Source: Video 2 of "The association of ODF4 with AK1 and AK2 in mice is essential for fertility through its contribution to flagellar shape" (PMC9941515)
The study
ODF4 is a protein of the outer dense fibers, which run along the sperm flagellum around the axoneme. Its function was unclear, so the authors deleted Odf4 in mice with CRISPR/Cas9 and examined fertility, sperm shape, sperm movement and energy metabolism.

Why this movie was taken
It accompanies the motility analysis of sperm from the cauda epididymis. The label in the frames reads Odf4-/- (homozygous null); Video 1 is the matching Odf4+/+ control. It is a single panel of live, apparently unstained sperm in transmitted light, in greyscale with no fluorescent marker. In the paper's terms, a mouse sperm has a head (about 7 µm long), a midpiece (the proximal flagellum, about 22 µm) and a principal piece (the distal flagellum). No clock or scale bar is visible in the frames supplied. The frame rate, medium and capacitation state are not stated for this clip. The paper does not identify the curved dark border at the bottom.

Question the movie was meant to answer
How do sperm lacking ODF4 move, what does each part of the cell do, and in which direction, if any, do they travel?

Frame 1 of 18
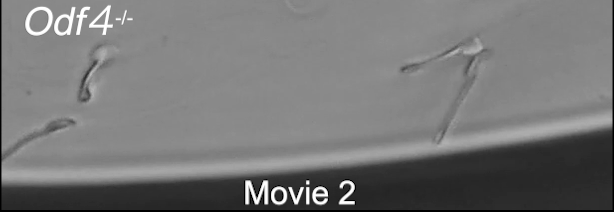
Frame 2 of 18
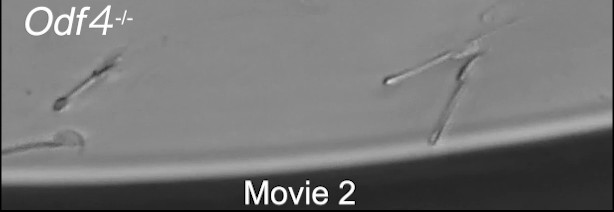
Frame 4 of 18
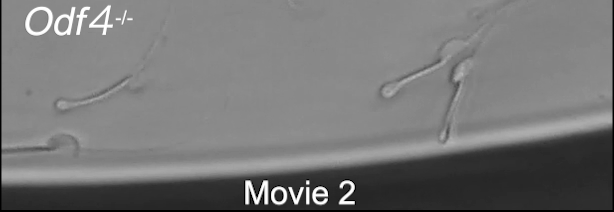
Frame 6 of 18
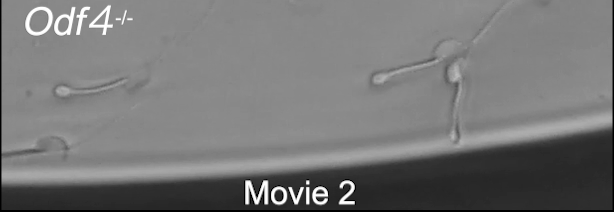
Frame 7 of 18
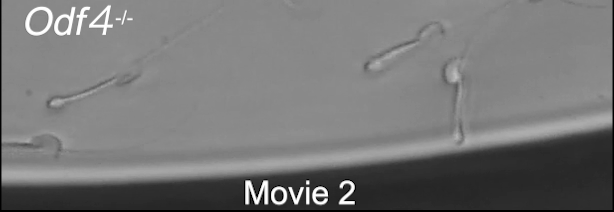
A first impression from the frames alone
Head roll and shaft rocking share one slow cycle, so the rocking may be a folded cell precessing, seen in projection. Seen: the upper-left shaft is closest to horizontal near frames 6 and 16 and steepest near frame 11, with another steep position at frame 1. That is about one cycle per 10 file frames. The head follows a similar cycle: it bulges toward the border in frames 4-6, is thin in 7-8, is hooked toward the other side in 9-13, thin in 14, and bulges toward the border again in 15-18. The left-pointing cell's head alternates similarly: far side in 4-7, edge-on in 8, border side in 9-10, edge-on in 11-12, far side in 13-14, edge-on in 15, border side in 16-18. The upper-left shaft also shortens in view (frames 1-2 and 13-16), and its tip changes between dark and pale, as if tilting through focus. Inference: one roll per rock means the shaft could sweep a cone around a travel axis. Projection would make this look like in-plane recoil. The notes treat rolling and rocking separately. Established: unfolded mouse sperm roll in step with their beat. Back-and-forth rolling, or aliasing of a faster beat, could give the same pattern.

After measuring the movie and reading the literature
Folded mutant sperm can rock without rolling
Of eight folded mouse sperm lacking ODF4 that I scored, one clearly flips its head in step with the swing of its folded front part, a second may do so, three show no such link, and three swing without any visible roll, so rocking does not require rolling, though one cell's swing is partly three-dimensional.

The decisive test, tracking depth and handedness of roll, cannot be run on a single focal plane, and the one focus cue available went against a steady cone. What can be tested is whether roll and rock are locked, and whether rocking needs roll.

Sperm lacking ODF4 are folded at the midpiece and travel bend-first. The first reader proposed that the swing of the folded shaft and the flipping of the head are one motion, a folded cell precessing around a cone.

For the upper-left cell the pattern is there. Its shaft goes from 70 to 10, up to 101 and back to -10 degrees; the head lies on the border side when flat, the far side when steep, and edge-on between. Angle and side correlate at r = 0.88, the best of 18 circular shifts, and projected length changes twofold. But only 1.5 cycles are seen, scoring was unblinded, an automatic index gave r = 0.47, and tip contrast reverses from +22.7 to -22.7 at the same phase one cycle later.

Across eight scored hairpin cells, the lock is clear in one, suggestive in one and absent in three. The border cell of the same movie supports the reader (r = 0.72, 2 of 18 shifts as good). The left-pointing comparison cell does not (r = -0.30, 11 of 18), nor do two in Movie 6.

The other three cells rock without visible roll. In Movie 6 two swing over 31 and 34 degrees about every 8 frames, head on one side, lengths varying 2-4%; one advances 106 pixels bend-first. In Movie 4 the head keeps one face while the shaft turns roughly 50 degrees. They may lie against a surface, so they show that roll is not required, not that the upper-left cell is planar.

Seen: rocking with and without rolling. Untested: cause. I infer that the folded part largely recoils to the beating principal piece, with rolling added in some cells. For the upper-left cell a back-and-forth roll and true rotation remain open.

The source paper reports backward movement and beat frequency but I found no rolling analysis; Fig. 6 fixes the head position, removing the rocking, and Figs 2, 7 and S10 give only velocities, tracks or direction. Beat-synchronised rolling, and beating without rolling, are established in unfolded mouse sperm (PMC4354980, PMC6023239). One or two folded cells doing the same is a small new case; high-speed holography of free hairpins would settle it.

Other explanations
1) In cell A the rock is partly a projected cone (rotation about a tilted axis). For: r = 0.88, length 38-79 px; C is compatible. Against: tip contrast reverses sign at the same phase one cycle later; B does not do it. Decisive test (depth and handedness) cannot be run on this clip. About 35% for A; under 5% as a general account of rocking, given 3 of 8 cells rocking without roll. 
2) Back-and-forth or abortive roll once per beat in A. For: established in unfolded mouse sperm (PMC6023239, PMC4354980); fits A as well as rival 1. Against: no handedness seen. About 45% for A. 
3) Chance match over 1.5 cycles with unblinded scoring. For: p floor about 1/18, five cells tested for correlation, automatic index only r = 0.47. Against: clear visual sequence in A. About 20% for A, higher for C. 
4) Aliasing. Methods give 30 fps for ordinary and 1,000-1,200 fps for high-speed video; which applies here is not stated. At 30 fps, 11 frames is about 2.7 Hz and 8 frames about 3.75 Hz, against null principal-piece beats of 3.9-5.4 Hz before and 7.8-10.8 Hz after capacitation, below the 15 Hz limit. B has large frame-to-frame jumps, so aliasing could hide a lock there; about 10-15%.

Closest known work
PMC4354980 (nearest; passages read): free mouse sperm roll at intervals synchronised with the flagellar beat; each beat yields a productive or abortive roll; some sperm beat without rolling. Same: head side switches with the beat in some cells and not in others. Differs: unfolded sperm. Left as new: the same mixture in folded, bend-first Odf4-null cells. PMC6023239 (passages read): holography of mouse sperm, large z-excursions, alternating CW and CCW rolls, z-waves without rolling. Same: roll coupled to out-of-plane movement. Differs: no hairpin, depth measured directly. PMC9941515 (source, passages read): hairpin sperm go backward; no rolling analysis found. PMC11809349 and PMC8387022 (not opened; abstracts): rotation or rolling lets asymmetric beats swim progressively. Searches 26, 33 and 34 found no paper on rolling in folded sperm.

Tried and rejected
Automatic head-side index: weak (r = 0.47) and affected by the label in f10-11, so visual scoring was used and flagged. Tip contrast as a depth cue: uncalibrated and not repeatable between cycles. Sinusoid fit to A's shaft length: R2 only 0.48. Movie 4 segmentation merged the principal piece at times. Cell H raw r = 0.61 is a shared slow drift, 0.12 after detrending. Splices or repeated frames: not found.

